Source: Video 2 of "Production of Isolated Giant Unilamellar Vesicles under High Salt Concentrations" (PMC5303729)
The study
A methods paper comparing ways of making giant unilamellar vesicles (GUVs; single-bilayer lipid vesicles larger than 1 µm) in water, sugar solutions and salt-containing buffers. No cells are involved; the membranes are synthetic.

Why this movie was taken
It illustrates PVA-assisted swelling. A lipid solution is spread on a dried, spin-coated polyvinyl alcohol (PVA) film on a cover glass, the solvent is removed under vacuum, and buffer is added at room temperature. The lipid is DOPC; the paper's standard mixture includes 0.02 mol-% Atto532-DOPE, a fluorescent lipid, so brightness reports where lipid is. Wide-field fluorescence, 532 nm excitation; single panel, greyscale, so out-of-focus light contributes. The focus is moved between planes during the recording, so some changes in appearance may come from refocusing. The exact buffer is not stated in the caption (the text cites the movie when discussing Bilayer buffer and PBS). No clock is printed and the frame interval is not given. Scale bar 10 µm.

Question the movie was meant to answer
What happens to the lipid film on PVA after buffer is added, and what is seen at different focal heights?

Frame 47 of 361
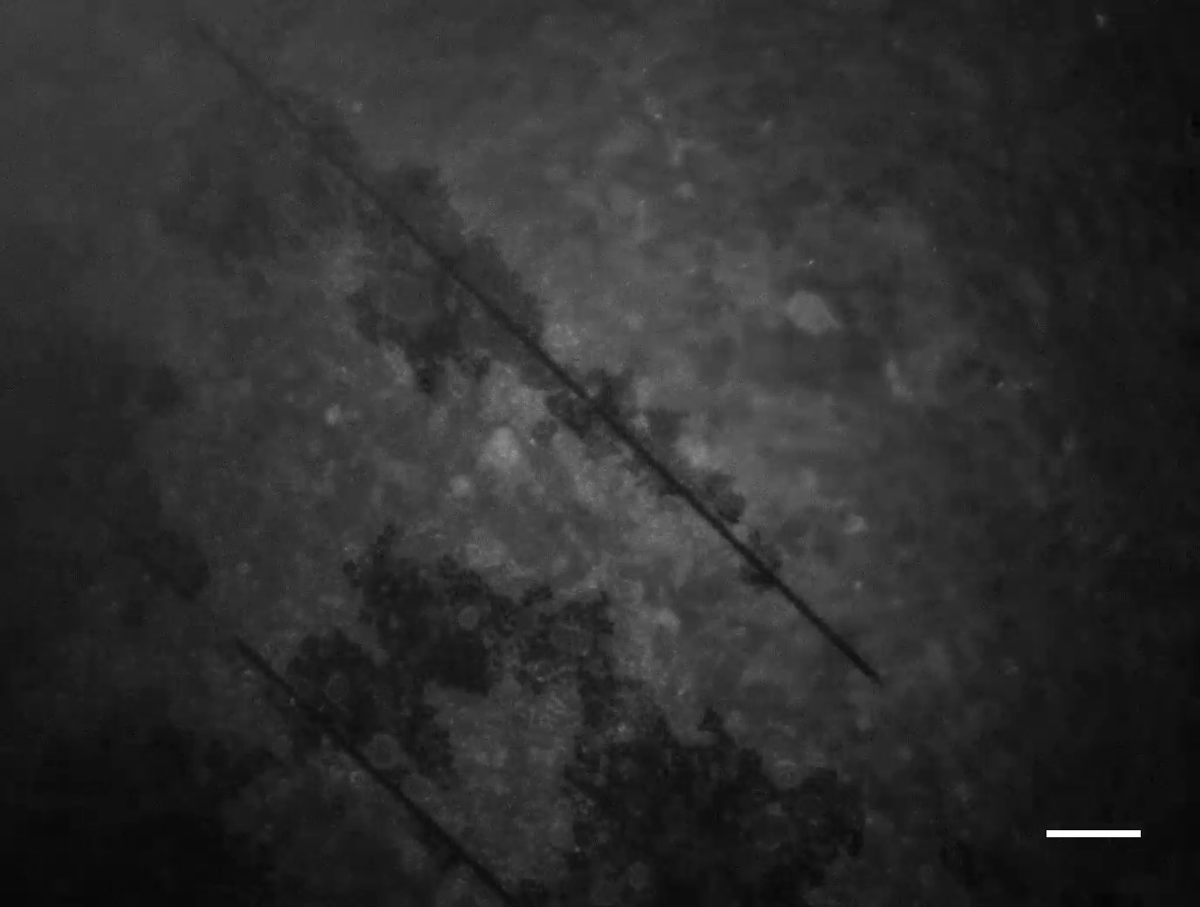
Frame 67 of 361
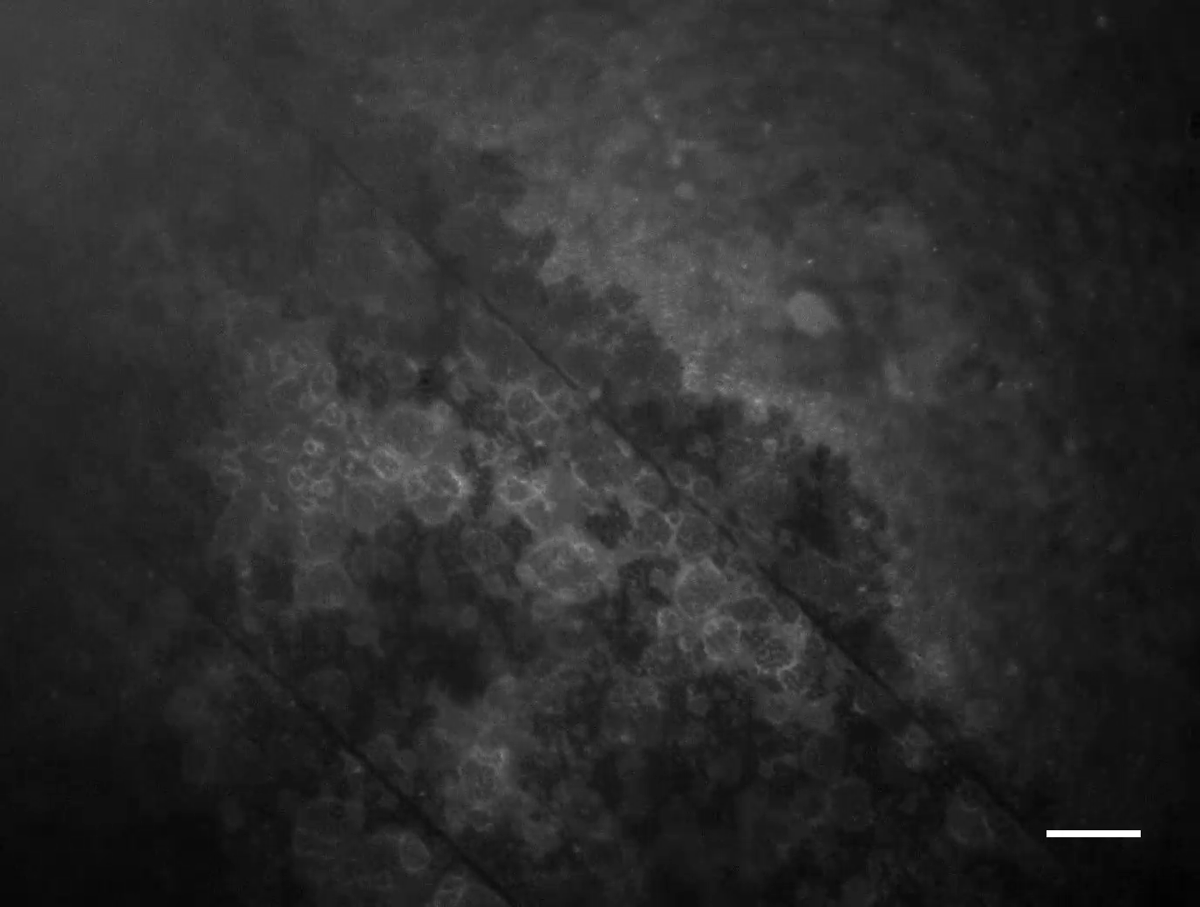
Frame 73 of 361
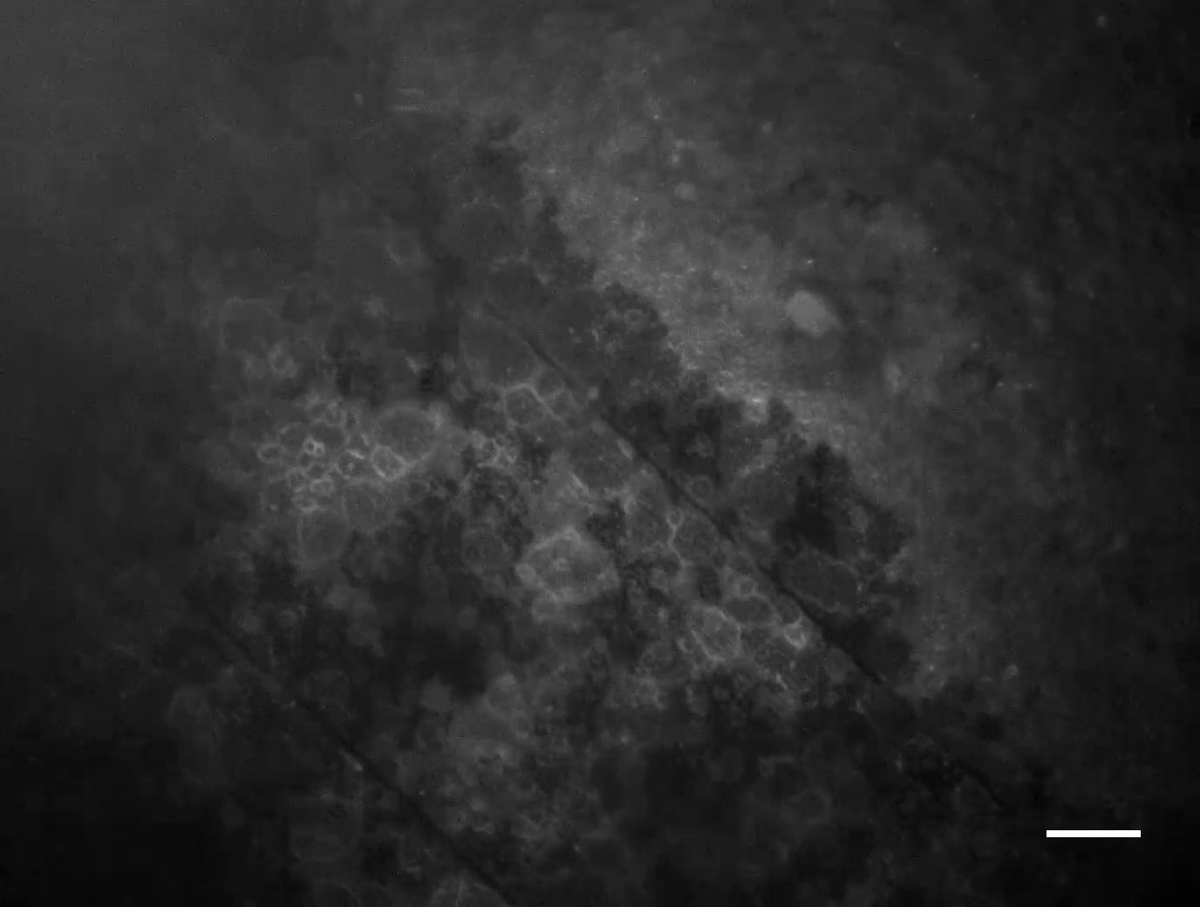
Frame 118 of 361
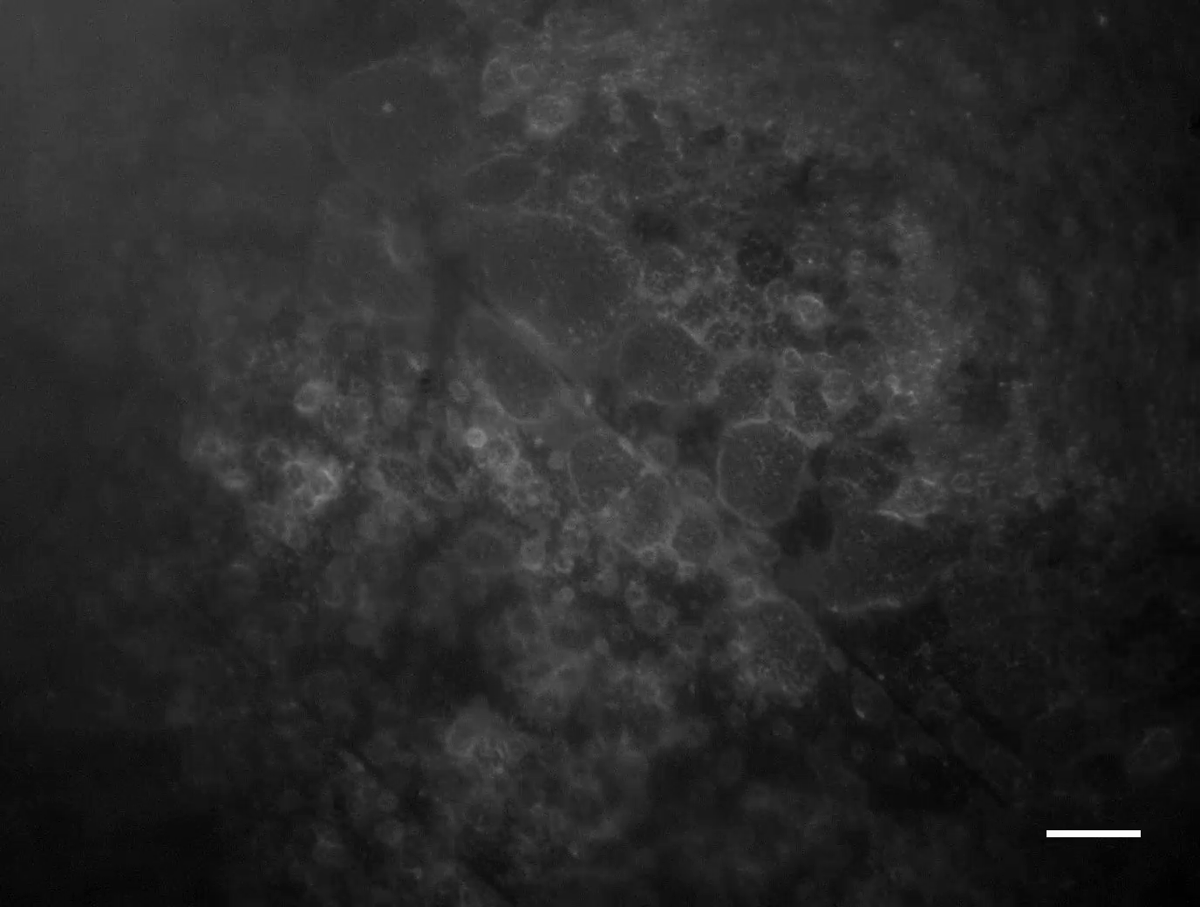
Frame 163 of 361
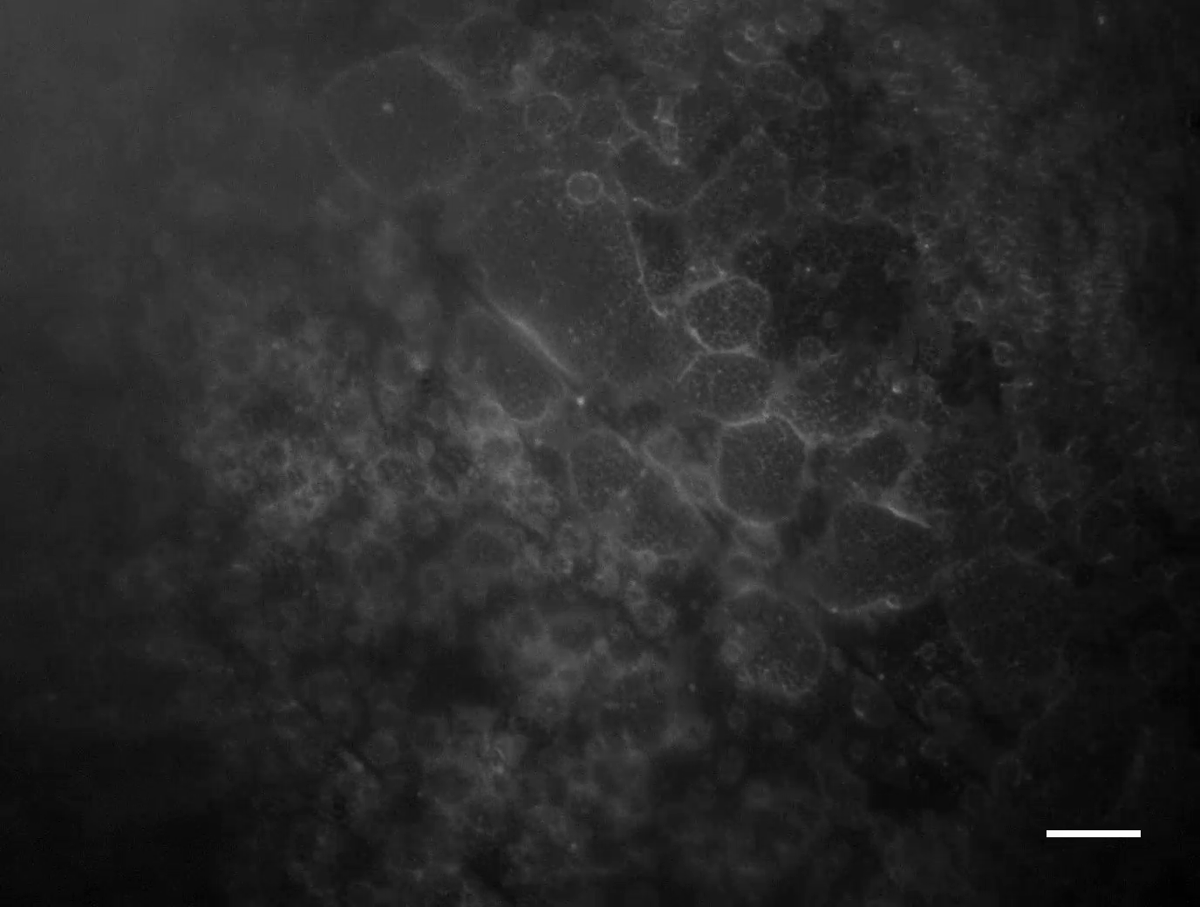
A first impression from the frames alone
Largest compartments seem to emerge as smooth blisters from the dark strip, without first passing through a visible small-ring foam. Seen: the bright granular film breaks into crowded 2–4 µm rings that coarsen. In the strip that had already gone dark, broad smooth areas gain a rim at roughly 9–20 µm (frames 93–134), and the sheets show little or no small-ring mosaic before that. Inference: there may be two routes. One is budding and fusion from a thick stack. The other is delamination of a thin remaining layer as one wide blister, helped by osmotic or swelling pressure from PVA. This qualifies the summary's view that fusion is the main route to the largest sizes: later mergers do occur, but the starting blisters were already large. It could also matter for lamellarity, since thin-layer blisters might be the better unilamellar vesicles. Faint early rings may have been lost in haze or lain out of focus.

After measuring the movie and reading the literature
Biggest dark-strip vesicles still grow by merging
In three of four large vesicles traced in or beside a darkened strip of lipid film, what looked like one ready-made blister was built from smaller neighbours whose shared walls disappeared, as the paper already says happens when crowded vesicles swell on a polymer; the fourth was too hazy to trace.

What cannot be settled comes first. The claim about how film first lifts in the strip needs focus-resolved imaging, which does not exist here; there is no second PVA movie; and an automatic size test failed, finding vesicle-sized 'cells' before wetting.

When buffer reaches a lipid film on polyvinyl alcohol, the film lifts into crowded vesicles. The first reader saw that a strip beside a straight dark line darkened early and later held the largest vesicles, and proposed that these rose as wide smooth blisters without a foam of smaller rings.

The darkening is real (patch means fall by about a quarter to a third), and the strip does look smooth in ordinary display. With local contrast normalised, 3 of 4 large compartments traced in or beside it are seen to come from smaller ones.

The oval starts as two units of about 7 and 8 µm whose shared wall goes at frames 79->80, and takes in a 9-10 µm neighbour at 124->125. A second compartment loses an inner wall at 75->76. The right compartment, finally the largest traced, gains a neighbour between 199 and 206 and the second compartment between 247 and 252. Since those two end as one, the three represent two final vesicles. The fourth, farther up the strip and named by the reader, is undecided: a smooth patch, one boundary lost by frame 82, no inner mosaic resolved.

Several measurements go against a simple reading. Among 2,433 random bright ridges the 99th percentile of one-frame loss is 1.16; two walls exceed it (1.48, 1.52) but 79->80 does not (0.80), although its line profile falls from 1.59 to -0.46. No 2-4 µm rings are resolved in the oval's own patch, though they are seen elsewhere in the strip. Two strip vesicles have dim rims (0.50, 0.61) against a film median of 0.74, but the film range is 0.42-0.87 and nothing is controlled. A display or focus step near frame 98-99 may explain part of the rims becoming clear.

What is seen is the loss of walls between neighbours. Fusion of closed vesicles is inferred; open half-spheres, reported in the paper for salt buffers, could join too. The force is untested.

The paper already says crowded vesicles on a polymer fuse into big GUVs, and later papers repeat it. Figures 2, 8, 9 and 10 show no second route. The finding is ordinary for three compartments and unresolved for one.

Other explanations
1. One wide blister of 9-20 µm lifted directly from a thin layer. For: smooth look; the upper compartment shows no inner mosaic. Against: 3 of 4 compartments have earlier multi-compartment stages. Probability for those three about 0.03; for the upper compartment about 0.3, cannot tell.

2. First units in parts of the strip lift at about 5-8 µm, without a 2-4 µm foam, and then merge. For: nothing finer resolved in the oval's patch. Against: 2-4 µm rings occur near B in the same strip; haze and compression hide faint rings. About 0.25. Compatible with the best explanation.

3. Smoothness is partly a display effect (dim membranes beside bright film and haze). For: contrast normalisation shows rings that plain sheets miss. About 0.85 as a contributor.

4. Refocus makes rims appear. There is a step at frame 98-99, so it may explain part of the rim clearing from 99 on. Against: wall losses at 75-80 and 124-125 lie away from it.

5. Thin-layer vesicles are more unilamellar. Normalised median rim brightness at 280: strip 0.50 and 0.61; seven film vesicles 0.42-0.87, median 0.74. The strip values are on the dim side, which goes the reader's way, but ranges overlap, n = 2, and illumination, bleaching and focal height are uncontrolled. Cannot tell.

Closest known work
Nearest: PMC5303729 itself (opened). Same: crowded vesicles on a swelling polymer fuse into big GUVs. Differs: no vesicle is traced. Left as new: only the frame-by-frame tracing of three compartments in its own movie.
PMC11765364 (opened): layers peel off, form vesicles and later fuse under crowding; gel swelling pushes normal to the lipid layer. Same: the proposed swelling pressure and fusion belong to one sequence. Differs: summary of earlier work, no dark strip.
PMC4943728 (opened): notes that earlier gel-assisted GUV reports suggest swelling, then fusion by crowding. Differs: polymersomes on agarose.
PMC12716198 (opened): polymer osmotic pressure promotes buds in salt. Differs: no PVA time series in the passages read.
Opened by keyword with nothing relevant found: PMC10116648, PMC8231826 (24), PMC7075891 (25), PMC6481701 (29), PMC9364335 (30). Horger 2009 and Weinberger 2013 were not in the search results and were not read.

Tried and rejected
Automatic watershed cell size: rejected, because it gave 7.5-9.8 µm 'cells' in the strip before wetting. It therefore says nothing for or against small rings.
First rim-brightness measure used misplaced circles; redone with traced contours. F 595 failed and the top-left strip vesicle is cut by the frame edge (its partial trace gave 0.18); both left out.
Traced contours of the small compartments are rough, so their diameters are good to about 1-2 µm (judged by eye).
Random-ridge null: 79->80 scored 0.80, below the 99th percentile.
Searches for a primary record of PVA growth dynamics found no two-route origin.

